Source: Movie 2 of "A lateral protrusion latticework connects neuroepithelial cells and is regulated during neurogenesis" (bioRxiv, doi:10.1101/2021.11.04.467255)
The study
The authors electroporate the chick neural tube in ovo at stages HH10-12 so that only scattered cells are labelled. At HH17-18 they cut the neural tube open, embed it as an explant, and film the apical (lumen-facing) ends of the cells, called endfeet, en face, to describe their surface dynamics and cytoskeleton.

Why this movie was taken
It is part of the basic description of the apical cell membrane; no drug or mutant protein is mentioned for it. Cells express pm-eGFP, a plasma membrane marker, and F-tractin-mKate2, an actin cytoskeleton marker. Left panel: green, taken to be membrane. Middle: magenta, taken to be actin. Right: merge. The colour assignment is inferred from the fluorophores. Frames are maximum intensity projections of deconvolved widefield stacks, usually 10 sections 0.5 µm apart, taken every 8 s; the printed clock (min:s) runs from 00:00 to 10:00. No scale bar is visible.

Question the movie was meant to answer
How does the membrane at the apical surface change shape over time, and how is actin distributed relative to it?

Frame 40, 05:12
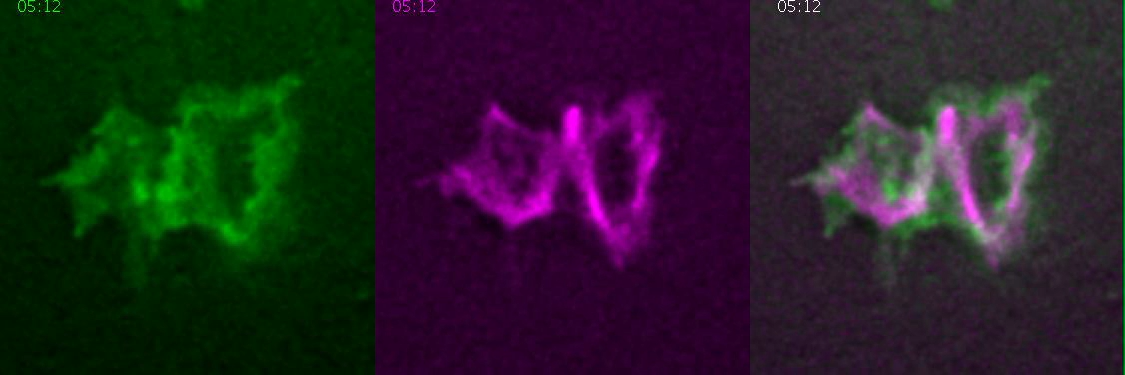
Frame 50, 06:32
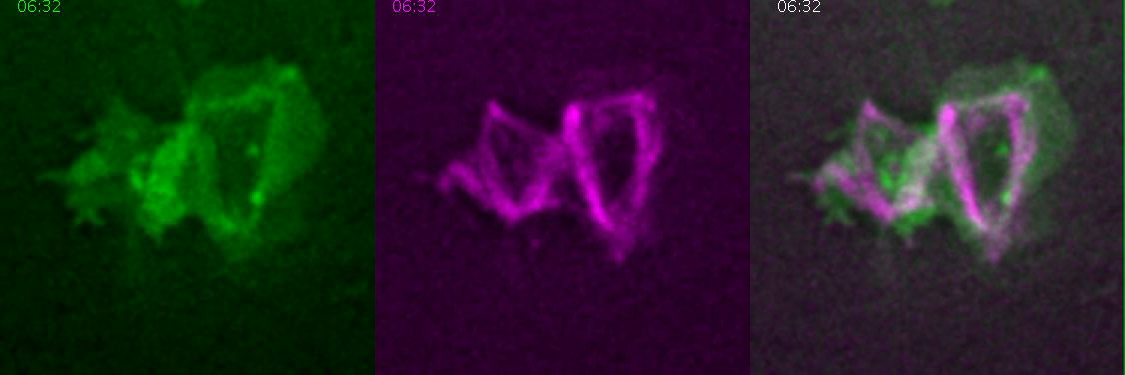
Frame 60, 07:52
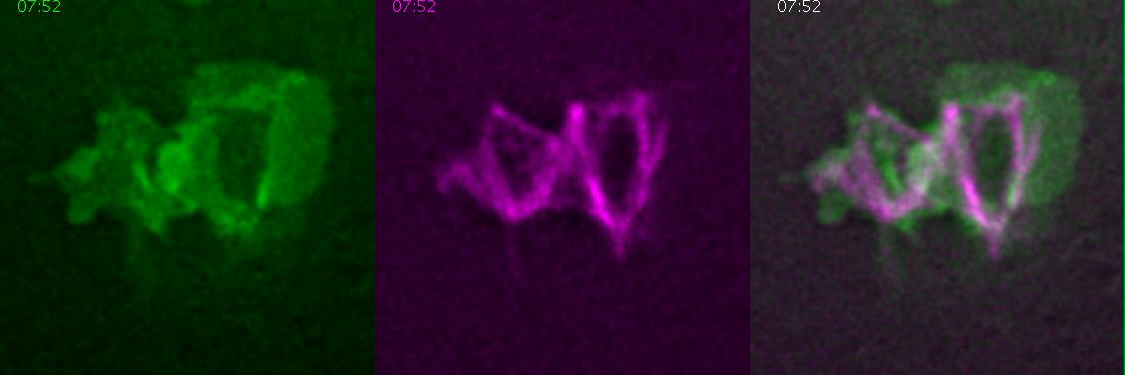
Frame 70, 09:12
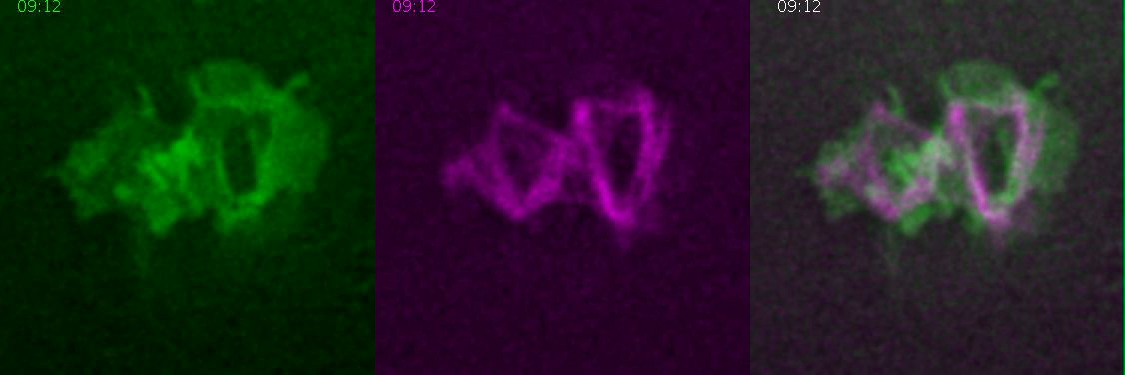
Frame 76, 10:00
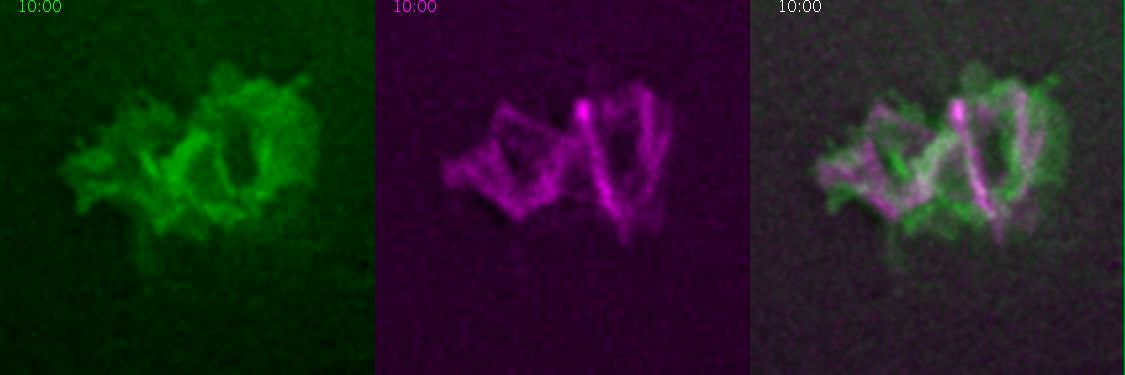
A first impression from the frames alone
A wide, smooth membrane sheet spreads beyond the ring with almost no detectable F-tractin. Frames show pm-eGFP widening beyond the ring from about 05:20, a broad rounded sheet at 07:52-08:32, and withdrawal afterwards. F-tractin in the far right part stays near background, while the neighbouring upper lobe carries a dim haze. The ring does not narrow clearly during the advance, so simple squeezing by apical constriction is not evident. Lamellipodia normally have an actin-rich edge and expanding blebs are initially actin-poor, but this sheet lasts minutes and is broad. Inference: very sparse branched actin, actin that F-tractin labels poorly, or slow pressure- or adhesion-driven spreading over neighbours. Bleaching weakens the claim of absence.

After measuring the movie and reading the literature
Broad membrane sheet carries weak, not absent, actin
A thin sheet of membrane spreading about 2 µm from one chick neural tube cell looks empty of the actin marker, but measurement finds a weak red signal out to its edge, so it can be read as an ordinary thin lamellipodium, although the film cannot prove that this weak signal is actin filaments.

First, what cannot be tested here: there is no phalloidin, no cytosolic red control and no GFP-only cell, so the movie cannot prove that the weak red signal in the sheet is actin filaments. Everything rests on one sheet of one endfoot in one movie.

The sheet is real. Its edge moves from x=298 in frame 37 to 331 in frame 64 and is back at 319 in frame 76. Using the 5 µm bar of Fig 2A, which shows the same field, it reaches about 2.1 µm beyond the ring at about 0.33 µm/min; the scale is inferred. The ring does not narrow as the sheet starts (66 to about 69 px), although a rough ring area shrinks during the last part of the growth.

The near absence of F-tractin is not confirmed. Red rises with membrane in the same pixels (-2.6 to +4.1, correlation 0.92), while three far boxes stay flat; a fourth box next to the left cell rose by 2.9 without membrane, which warned of a fading deconvolution halo. A control matched for distance from bright F-tractin removes that doubt: the sheet is above membrane-free background at all five distances, in 33/33, 33/33, 32/32, 27/27 and 18/19 frames. The band just inside the edge is above outside in 33 of 33 frames. The signal is near 3% of the ring, easily lost beside it.

Results against my reading: there is no leading actin band over all frames, only in 8 plateau frames. Raw red/GFP does not fall with bleaching, and is close to the lowest ratios found, so some GFP bleed-through is possible; one green patch suggests it is a minority. The upper lobe carries more red per membrane in 4 of 4 time windows (0.36-0.59 against 0.22-0.29).

The best reading is an ordinary thin apical lamellipodium (about 65%). A sheet with only unbound reporter (17%) or mostly bleed-through (8%) remains possible. Cause and mechanism are untested: a bleb is unlikely from its slow growth, and adhesion to neighbours cannot be seen.

The authors use this movie as their lamellipodium example, show a later frame with this sheet, and plot lengths that cover it (Fig 2A, B). They call the lamellipodia actin rich from Movies 1-3, as does the journal version, PMC8995095. None of Figs 1, 2, 5, 7, S1 and S2 plots F-tractin in them. For this one sheet, 'weakly labelled' is closer than either 'actin rich' or 'almost none'. Zero of five other movies repeat it. I score it low.

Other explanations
1. F-actin-poor sheet filled by cytoplasm, red from unbound reporter. FOR: flat haze near 3% of ring, no consistent edge band. AGAINST: only the plateau-frame edge excess. Untested; about 17%.
2. Red is largely GFP bleed-through, so actin really is near absent. FOR: sheet ratio near the lowest ratios found, no decline with bleaching. AGAINST: top patch 0.02-0.045, ring interior GFP 17 with red -4.8, the latter inside the halo. About 8%.
3. Pressure-driven bleb. FOR: smooth outline, weak actin. AGAINST: about 0.33 µm/min for minutes, no ring narrowing at onset; classical blebs grow in seconds to tens of seconds (established knowledge). About 3%.
4. Adhesion-driven spreading over neighbours: neighbours unlabelled, z projected; untestable, about 4%.
5. Actin that F-tractin labels poorly: PMC5690639 cites F-tractin as phalloidin-like in XTC cells; about 2%.
6. Focus or tilt: edge moves smoothly and withdraws, GFP total within about 6%; about 1%.

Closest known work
Nearest: PMC8995095 (opened at keywords), the published version, J Cell Sci 2022: same system and experiment, calls apical lamellipodia actin rich, 1.44 ± 0.60 µm. Left as new: only a measurement that one such sheet has weak red signal, about 3% of ring and lower per membrane than its neighbour lobe.
PMC10173786 (opened at keywords): WAVE-2/Arp2/3-dependent lamellipodia-like protrusions at MDCK junctions. Same: epithelial sheet-like protrusions. Differs: about 0.8 µm, junctional, actin rich.
PMC5690639 (opened at keywords): actin probes differ by structure; bears on the labelling rival only.
PMC11809415, PMC4773234: not opened, seen in search.

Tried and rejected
Hole-area segmentation failed (zeros in many frames), replaced by ridge width and ridge area. GFP-to-F-tractin lag: frame-difference correlations only 0.22-0.31 at lags 0 and +1, no order claimed. Ring registration for drift unusable because the ring changes shape. Early right lobe (frames 1-5) rejected as comparison: too narrow, ring skirt contaminates it. Movie 13: F-tractin patchy throughout the membrane area, but that is an endfoot body. Movie 1: one hand-placed box on a thin membrane area has red 22.9 falling to 7.8 for GFP 22.6 to 16.2, a single example with a different display scale. Latrunculin Movie 24 shows no obvious spreading sheet in 6 sampled frames, but the DMSO movie has only faint possible ones, so it does not test mechanism. Bleaching-based bleed-through test gave no decline and so did not support my reading.

